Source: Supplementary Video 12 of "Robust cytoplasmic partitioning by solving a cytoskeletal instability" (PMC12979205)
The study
The authors combine theory, frog egg extract and live zebrafish and Drosophila embryos to ask how microtubule asters split cytoplasm into compartments, with or without membranes between them.

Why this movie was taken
To follow asters in living embryos held in interphase. Cycloheximide blocks protein synthesis and arrests the cell cycle; cytochalasin B blocks actin polymerization and, in zebrafish, furrow formation. Six slides play in turn. Slide 1: zebrafish at the 8-"cell" stage, both drugs; microtubules (green; probably EGFP-Doublecortin) at two planes, left and middle, and cortical actin (cyan; probably utrophin-mCherry), maximum projection, right; bar 100 µm. Slide 2: syncytial Drosophila, both drugs. Slides 3-5: zebrafish arrested at other stages, including 16- and 32-cell. Slide 6: Drosophila, cycloheximide only, microtubules green (exact marker not stated): left, nuclear cycle 12, bar 10 µm; right, labelled "pre-blastomere stage", bar 20 µm. Slide 1 starts at 0.0 min; slide 6 has a separate clock on each panel.

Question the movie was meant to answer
With the cell cycle arrested, what happens over time to the asters and the regions between them in each species?

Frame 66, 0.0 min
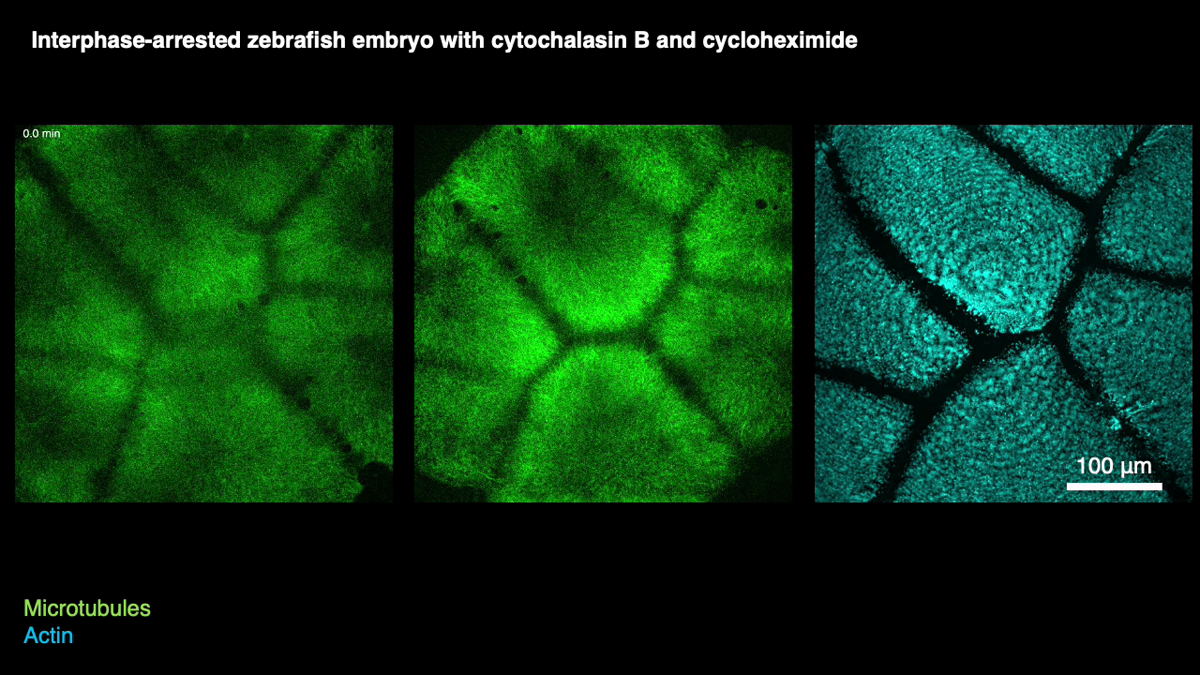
The early zebrafish embryo divides a shared, yolk-connected cytoplasm using microtubule asters, radial arrays that grow outward from centrosomes after each mitosis. Where neighbouring asters meet, work in frog eggs and extract shows that antiparallel overlaps are pruned, leaving a microtubule-poor zone that normally positions the furrow. Here cytochalasin B should prevent furrows from sealing those zones, and cycloheximide should block synthesis of the cyclin needed for the next mitosis. The asters are therefore held against one another far longer than a normal cycle allows. The test is whether their boundaries are inherently stable, or whether self-amplifying microtubule growth eventually lets one aster invade another.

At the start, the cytoplasm is already partitioned. Dense microtubules fill each compartment and thin out sharply along bands that meet at junctions, most clearly in the middle plane, where microtubules are densest beside the central boundary. The dimmer compartment interiors may reflect nuclear or yolk-rich regions, or simply how the plane cuts each dome. Cortical actin follows the same map: it covers each territory, partly in concentric arcs, but is depleted along the borders. Actin is thus not wholly lost, yet no actin-rich furrows are evident. One frame cannot exclude membrane in these gaps, nor show whether they will last.

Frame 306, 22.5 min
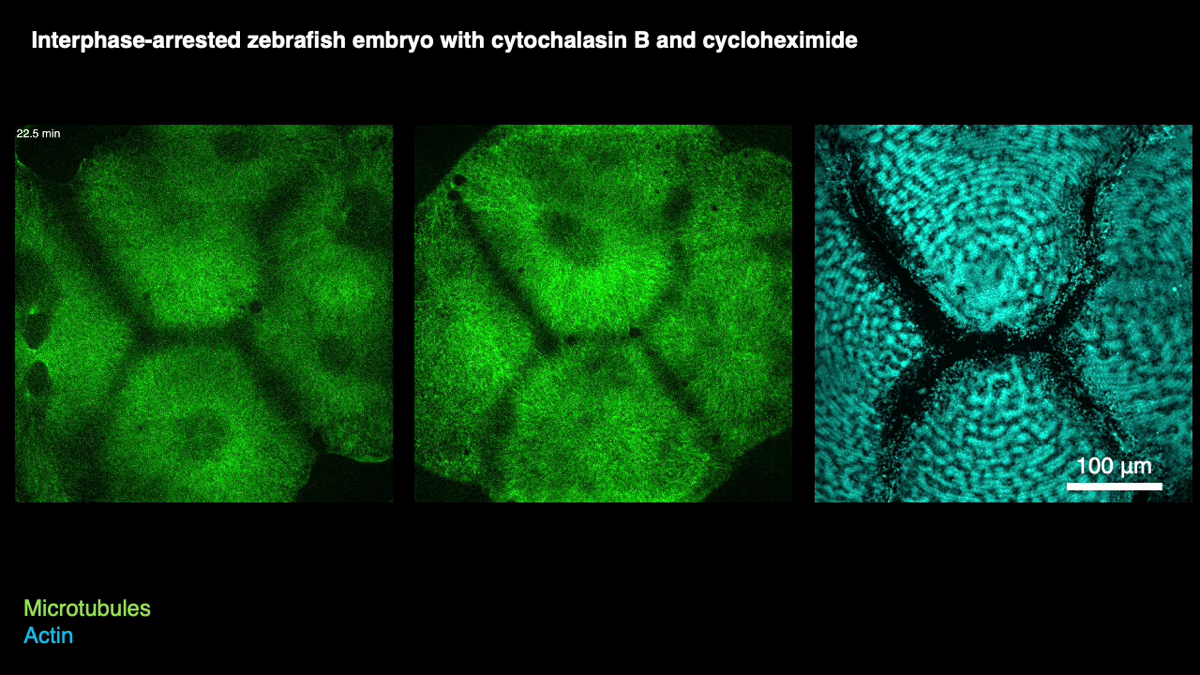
Held past a normal cycle of about 15 min, the asters stop sharing the cytoplasm equally and neighbouring territories merge. Microtubules fill the band between the two left-hand compartments and the upper band first, mostly by about 9-12 min, then the band between the right-hand pair, by about 12 min in one plane and 16 min in the other. The matching cortical actin gaps close later, around 12 min for the upper one and 16-18 min on the left, while the right-hand one is still partly open at 22.5 min. The cortex thus seems to follow the cytoplasm: in frog extract, zones between asters disassemble F-actin as well as microtubules (PMC7759381), so losing a zone should let actin return. Four main territories remain in view, although their upper-right border is becoming patchy in the middle plane.

Microtubule-poor bodies, probably nuclei, appear inside merged territories. The right-hand two stay about 145 µm apart, but the left-hand two seem to draw together, from about 155 to 55 µm between 12 and 22.5 min, each trailing a bright focus, perhaps a centrosome. No spindles appear, consistent with interphase arrest.

Self-amplifying microtubule growth probably lets asters invade across weak boundaries, though these markers cannot exclude regression of partial furrows. The surviving bands may be older cleavage planes.

In the middle plane microtubules also lose much of their enrichment beside the centre, while cortical actin coarsens from fine arcs into patches, suggesting slow network reorganization under cytochalasin.

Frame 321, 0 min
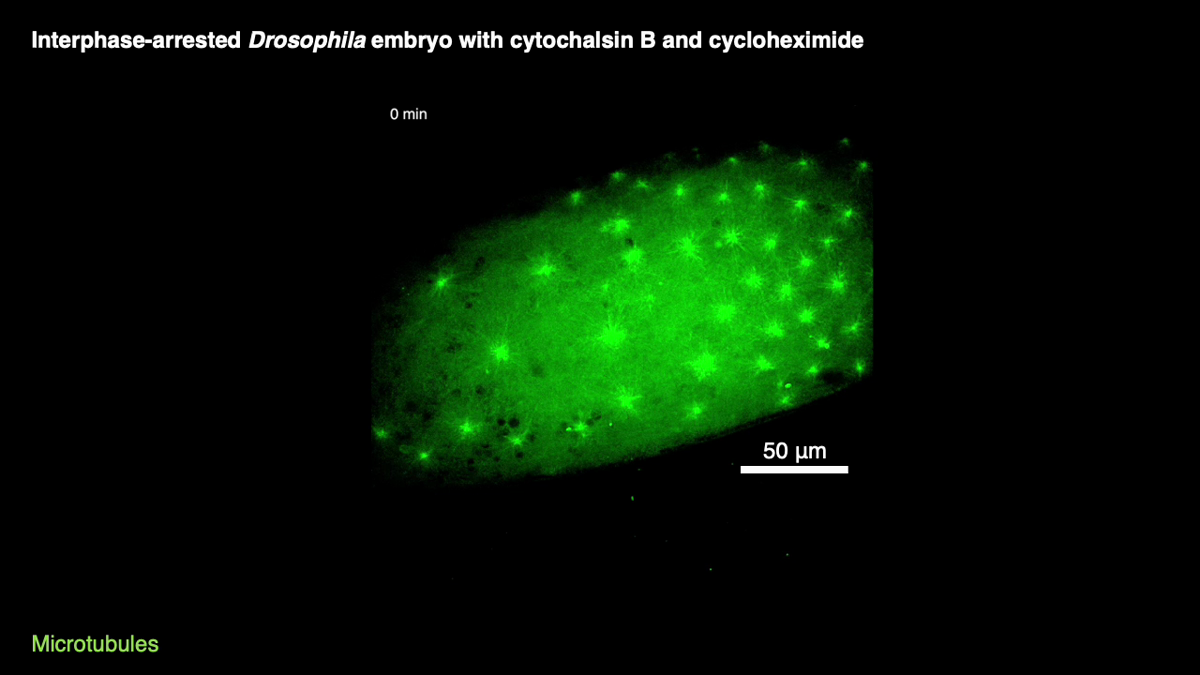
The movie now turns to a fly embryo, which starts with a different solution: many small asters share one syncytial cytoplasm while staying apart. About 40 are in view, each a bright centrosomal focus with microtubules visible for only several micrometres, whereas zebrafish microtubules filled territories over 100 µm wide. Between foci the signal is diffuse, probably unpolymerized tubulin or microtubules too sparse to resolve, and no sharp depleted bands appear. Short arrays would fit weaker microtubule amplification away from the centrosome, so neighbours may have little opportunity to invade one another, but that is a guess from one frame.

The asters are unevenly distributed. Away from the tapered pole they sit roughly 15–20 µm apart in a fairly regular array, as expected if neighbours repel; toward the pole they are often 35 µm or more apart. That sparseness could reflect incomplete nuclear arrival there or asters lying out of focus. With actin assembly and cycling blocked, the test is whether this spacing persists.

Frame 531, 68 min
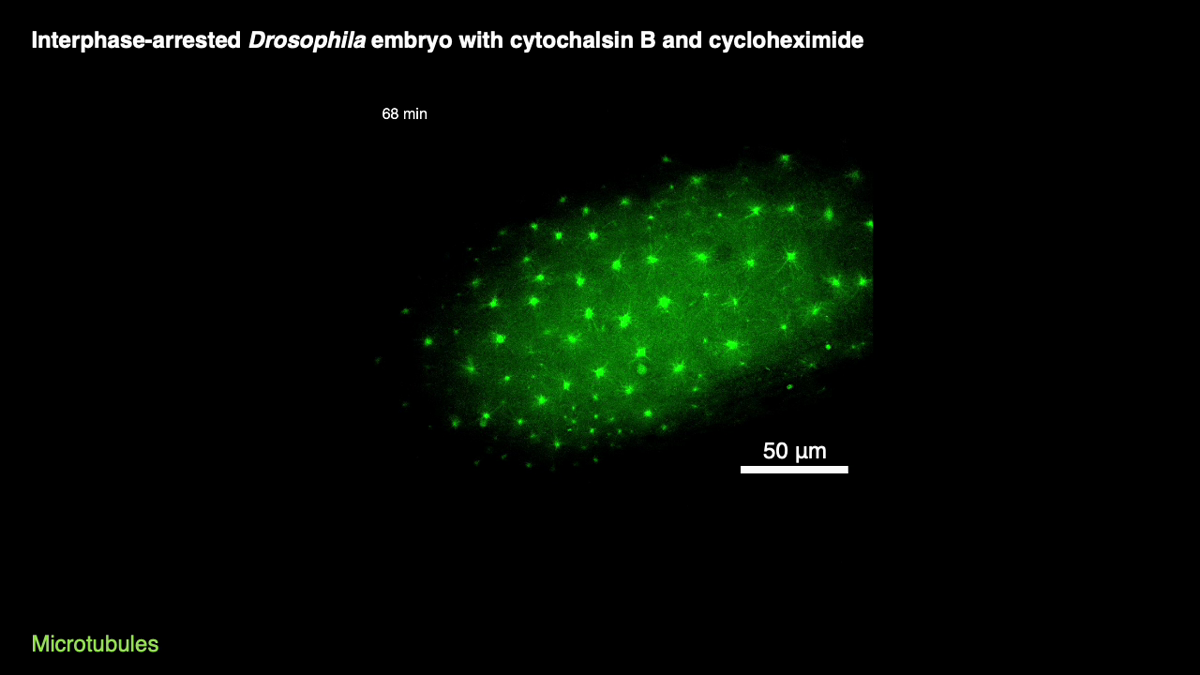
The fly asters stay separate for over an hour of arrest and even out across the embryo, unlike the zebrafish asters, whose territories merged. The sparse polar half fills progressively from 0 to about 34 min. The other end first gains asters until about 12 min and then thins, so the two ends reach similar densities, with nearest neighbours about 14-19 µm apart. The polar gap in my earlier note was therefore temporary. Redistribution alone cannot explain this, because the asters in view rise from about 40 to 65-70 over the same time. Some therefore probably rise from deeper cytoplasm or come from centrosomes that keep duplicating, as in interphase-arrested fly mutant embryos (PMC10911390). Mutual repulsion, known from fly explants, could then space them; no actin marker shows how far this happens without actin.

After about 46 min the asters weaken: their microtubule halos shrink to compact foci with a few fine rays, and the diffuse signal dims. Microtubule nucleation may be declining under prolonged drug treatment, although bleaching or focal drift could contribute. Small puncta also collect along one flank from about 54 min, perhaps free centrosomes or aggregates. No neighbour visibly takes over another's territory, consistent with weak self-amplification limiting invasion.

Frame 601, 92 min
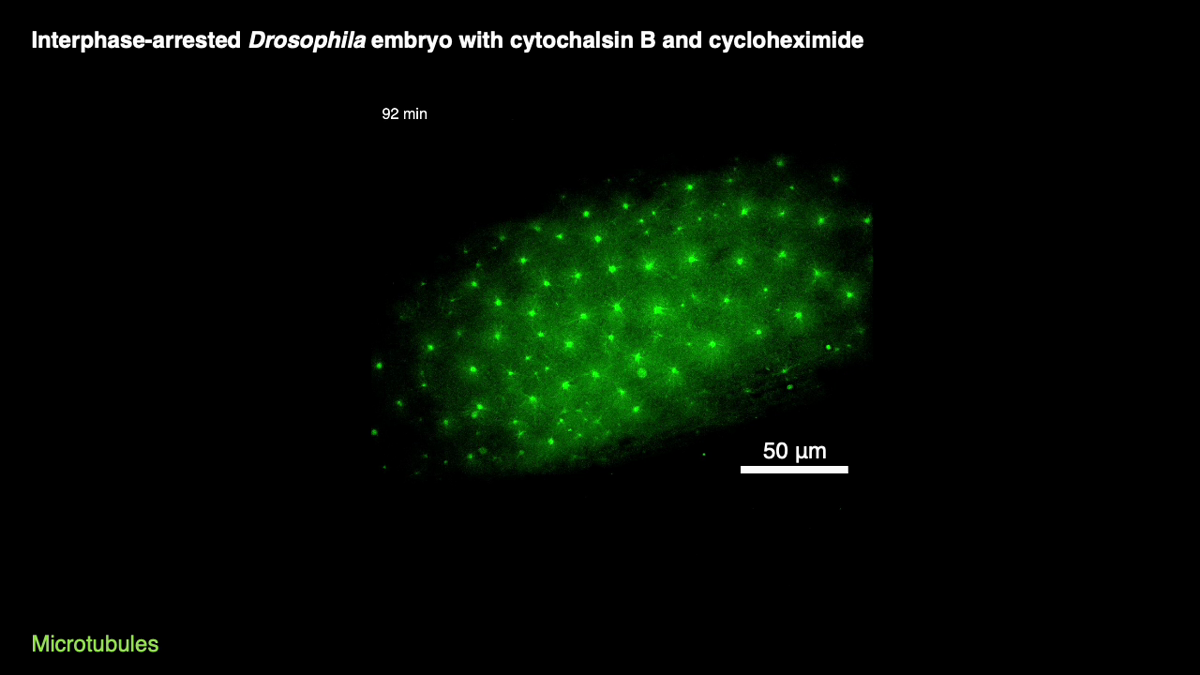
The fly asters still hold their separate territories after an hour and a half of arrest, even as their microtubules thin further. The main foci keep much the same neighbours and roughly 15–25 µm spacing from 68 to 92 min, so the even array looks like a near-steady arrangement rather than a pause before merging.

The weakening is not steady, though. Rays and diffuse signal strengthen again around 72–80 min as more of the lower flank comes into view, so my earlier note probably overstated the loss at 68 min, part of which was focal. By 92 min the foci are smaller, with faint hazes around many and darker cytoplasm between. Those hazes may be short, unresolved microtubules still marking each territory.

Small foci persist along the flank and appear between larger asters. They could be centrosomes duplicating without mitosis, as in arrested frog embryos, or rising from deeper cytoplasm. Even these close neighbours do not visibly trigger takeover.

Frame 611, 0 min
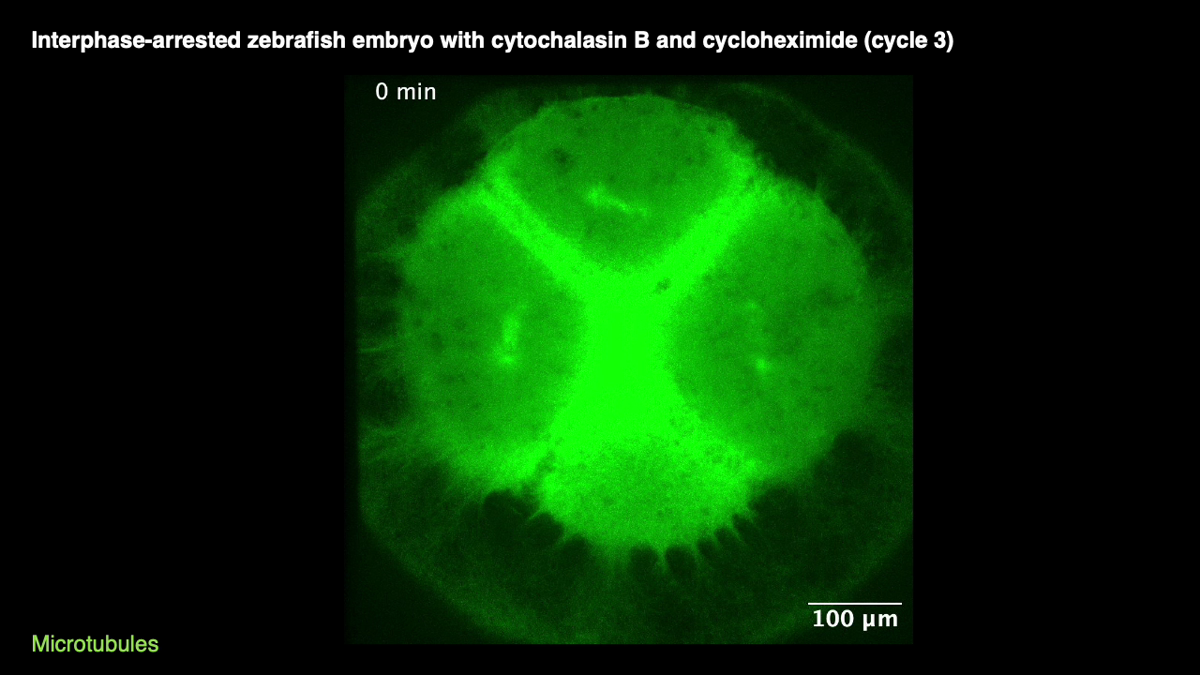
The movie returns to a different zebrafish embryo, caught at an earlier stage with four large territories rather than the eight-"cell" layout of slide 1. Three territories each hold an elongated microtubule structure or paired foci spanning roughly 60–70 µm. These are probably mitotic spindles or freshly separated aster centres, so the embryo may be finishing division before its arrest in interphase. The fourth shows none, perhaps because it lies out of plane.

Unlike slide 1, the marker is strongest between territories and weaker around the inner structures. One guess is that mitotic kinase activity has spread outward from each nucleus, disassembling microtubules there first and leaving the old arrays at the shared borders. Convergence of thicker cytoplasm or pooled marker protein could also contribute, and saturation hides any narrow gap within the bands. What follows should show whether new asters fill these territories, form depleted boundaries and then keep them.

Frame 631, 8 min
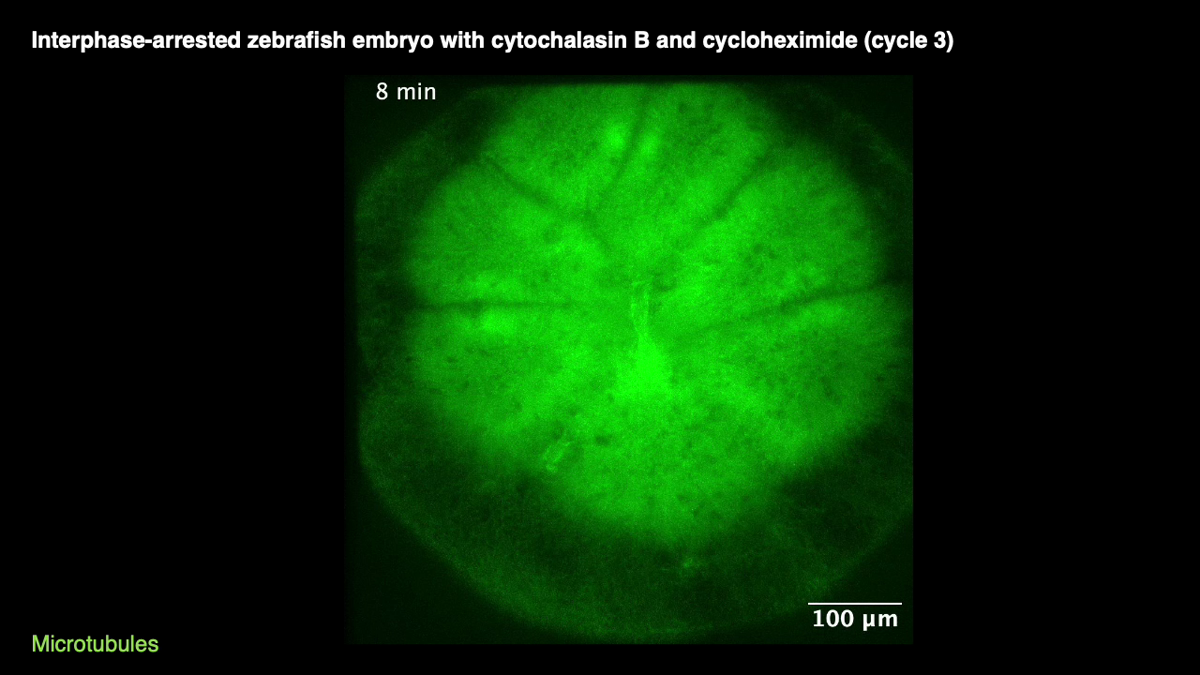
The embryo finishes the mitosis already under way and rebuilds its asters, turning three of the four territories in view into paired compartments. That confirms the elongated structures were spindles: they thicken until about 2 min, then by 5 min give way to paired foci. Microtubules next spread through the cytoplasm, and a depleted band opens at each spindle's midplane, first as a short notch and by 8 min as a long line crossing the territory. This fits pruning where sister asters meet, with furrows presumably blocked. The foci lie only about 35–40 µm apart beside these bands, so they may be split central-spindle remnants rather than centrosomes.

The old borders narrow from their flanks as mitosis ends, supporting my guess of outward-spreading disassembly. By 8 min the upper two have become microtubule-poor, probably as non-sister asters meet there, while a bright core persists at the centre. The fourth territory shows no clear new band. Stability remains untested.

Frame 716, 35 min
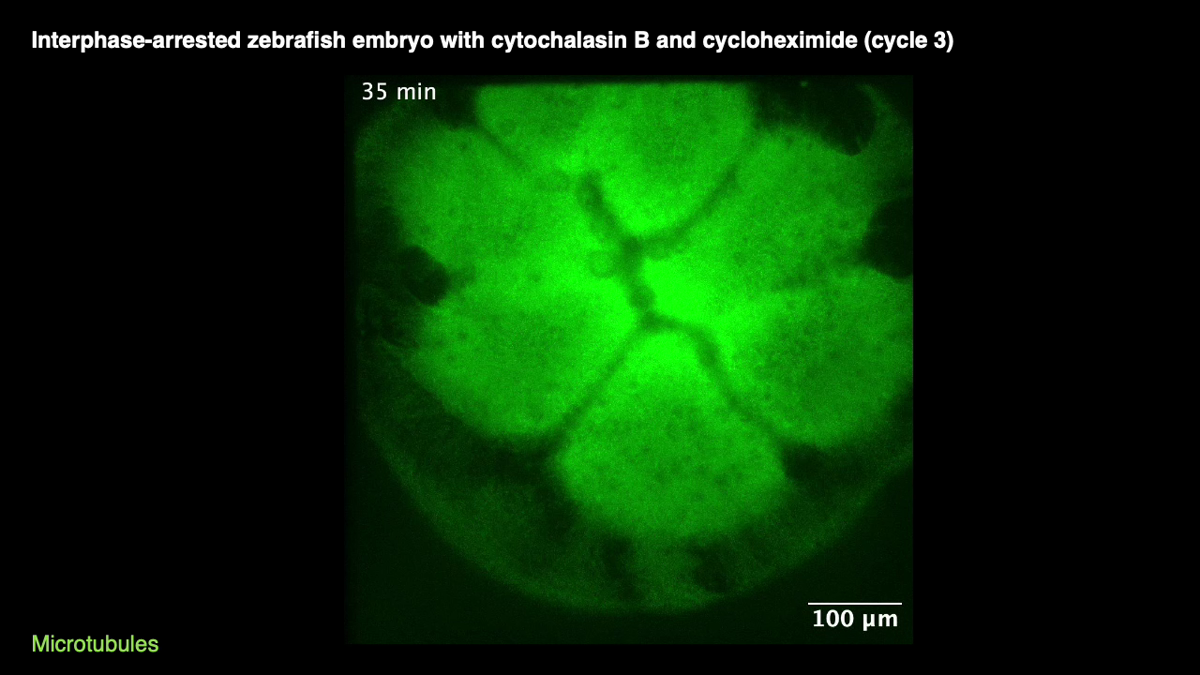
The asters first complete their partition, then undo its newest part. By 12 min sharp microtubule-poor bands enclose seven compartments, including two borders around the fourth territory that were indistinct at 8 min. That territory itself stays undivided. The bands between sisters then fail one pair at a time: the right pair's turns patchy from about 16 min, the top pair's fades over about 21-32 min, and the left pair's, still sharp at 20 min, is gone by about 32 min. Microtubules fill each gap, restoring four large territories.

Most older borders persist, which strengthens my slide 1 guess that survival tracks cleavage age. Why age should help is not shown. Membrane left from earlier divisions could shield the old borders, but cytochalasin-treated embryos that keep cycling in this study hold similar bands that look dark, not bright, in a lipid stain over much of the dome. A wider gap poor in cytoplasm is another possibility. Age is not absolute protection either: the older upper-left border loses more than half its contrast between about 22 and 35 min, most clearly near its inner end.

Microtubule signal concentrates beside the central boundary, where rounded microtubule-poor bodies appear, perhaps membrane blebs or yolk.

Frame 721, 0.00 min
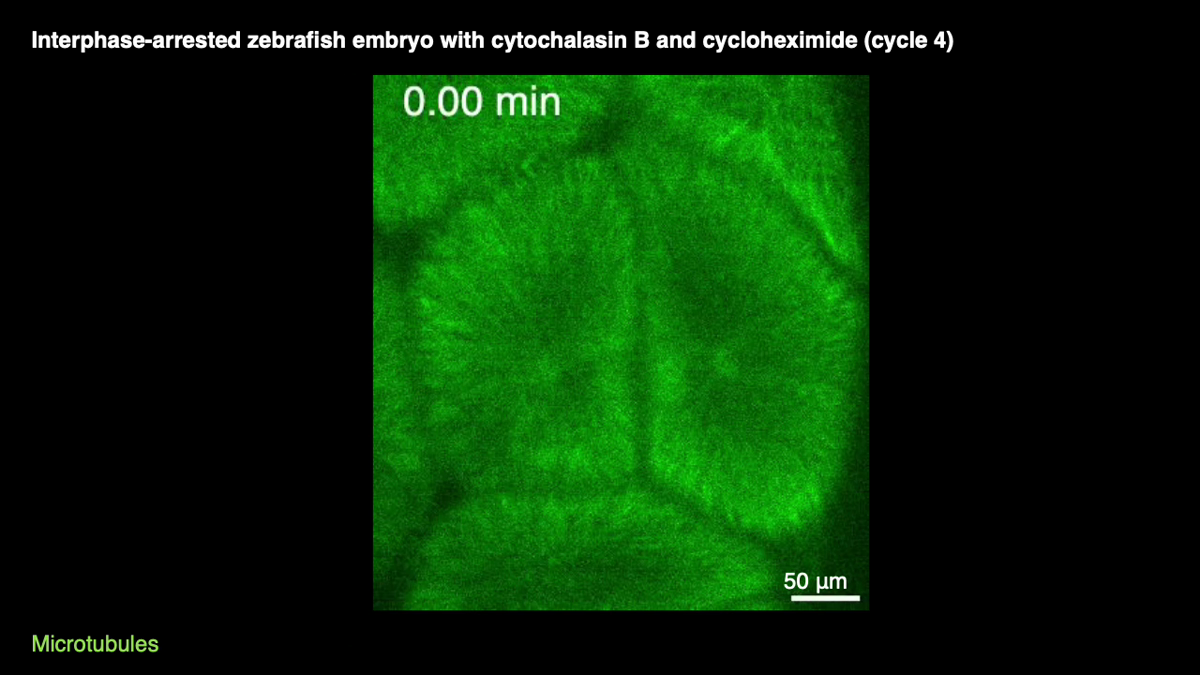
The movie moves to another zebrafish embryo, labelled cycle 4 and so probably one division later than the last, with its cytoplasm already partitioned. Two asters share a rounded domain, each filling a compartment roughly 150 µm wide. Radial microtubule bundles fan toward the outer edges, while a microtubule-poor band about 10 µm wide separates the pair, as expected where opposing microtubules are pruned. That band is clear along its lower part but faint toward the top, unlike the darker, wider gaps at several outer corners. The pair may therefore be sisters meeting at the youngest border, though one frame cannot establish lineage.

Microtubules are sparser around a small focus in each compartment, with the foci about 125 µm apart. These could be centrosomes, with the asters hollowing as growth favours their edges, or small spindles forming as mitotic kinase clears nearby microtubules. If cleavage age governs survival, the shared band should fail first.

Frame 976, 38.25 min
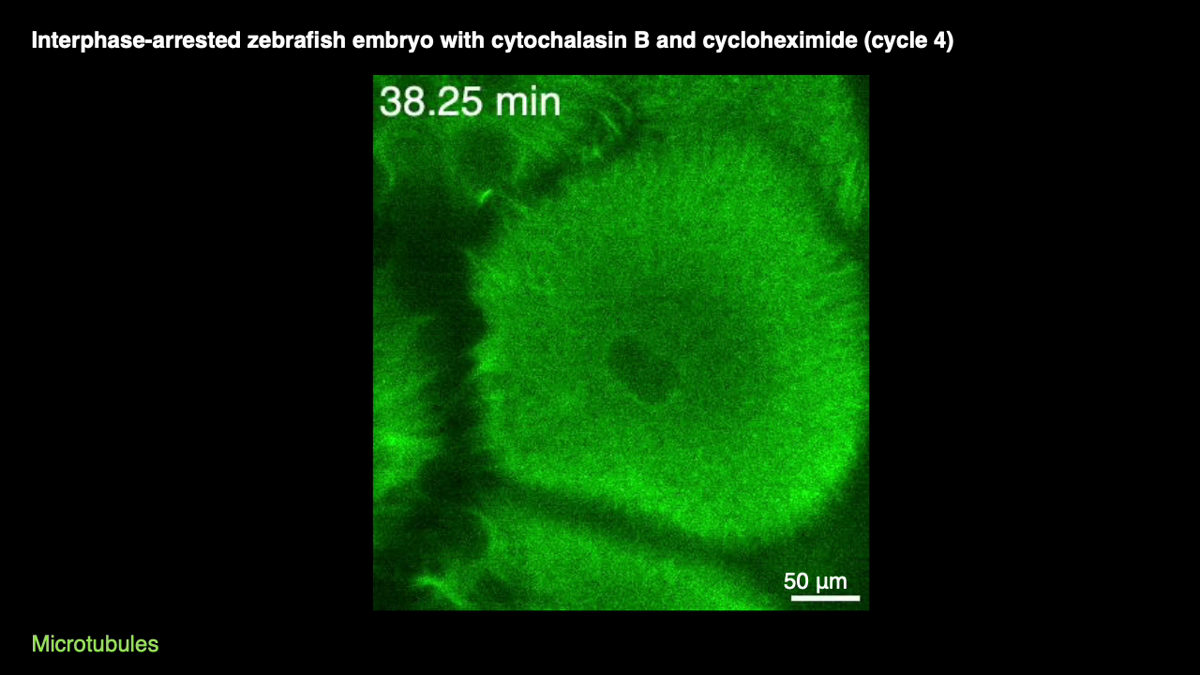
The two asters merge into one, and their shared boundary fails first, as predicted if it is the youngest. Microtubules fill the band by 4.5 min, leaving a dense ridge, and by about 18 min a single radial array spans the domain. Rounded, microtubule-poor nuclei emerge where the foci lay, so my spindle alternative now looks wrong. They close from roughly 100 to 30 µm apart between 4.5 and 11 min, then meet as one two-lobed body, pressed together or fused. Dynein may draw them inward: once the boundary is lost, longer microtubules toward the sister would favour centring, much as pronuclei are brought together, but no motor is tested here.

The outer borders end intact. The lower one blurs from about 6 to 13 min but returns by 25 min as a broad band, so a blurred border is not always a lost one, while the left one widens to about 50 µm beside rounded dark bodies. Retracting cytoplasm, blebs or yolk may open that gap. Whether membrane also blocks invasion there cannot be seen.

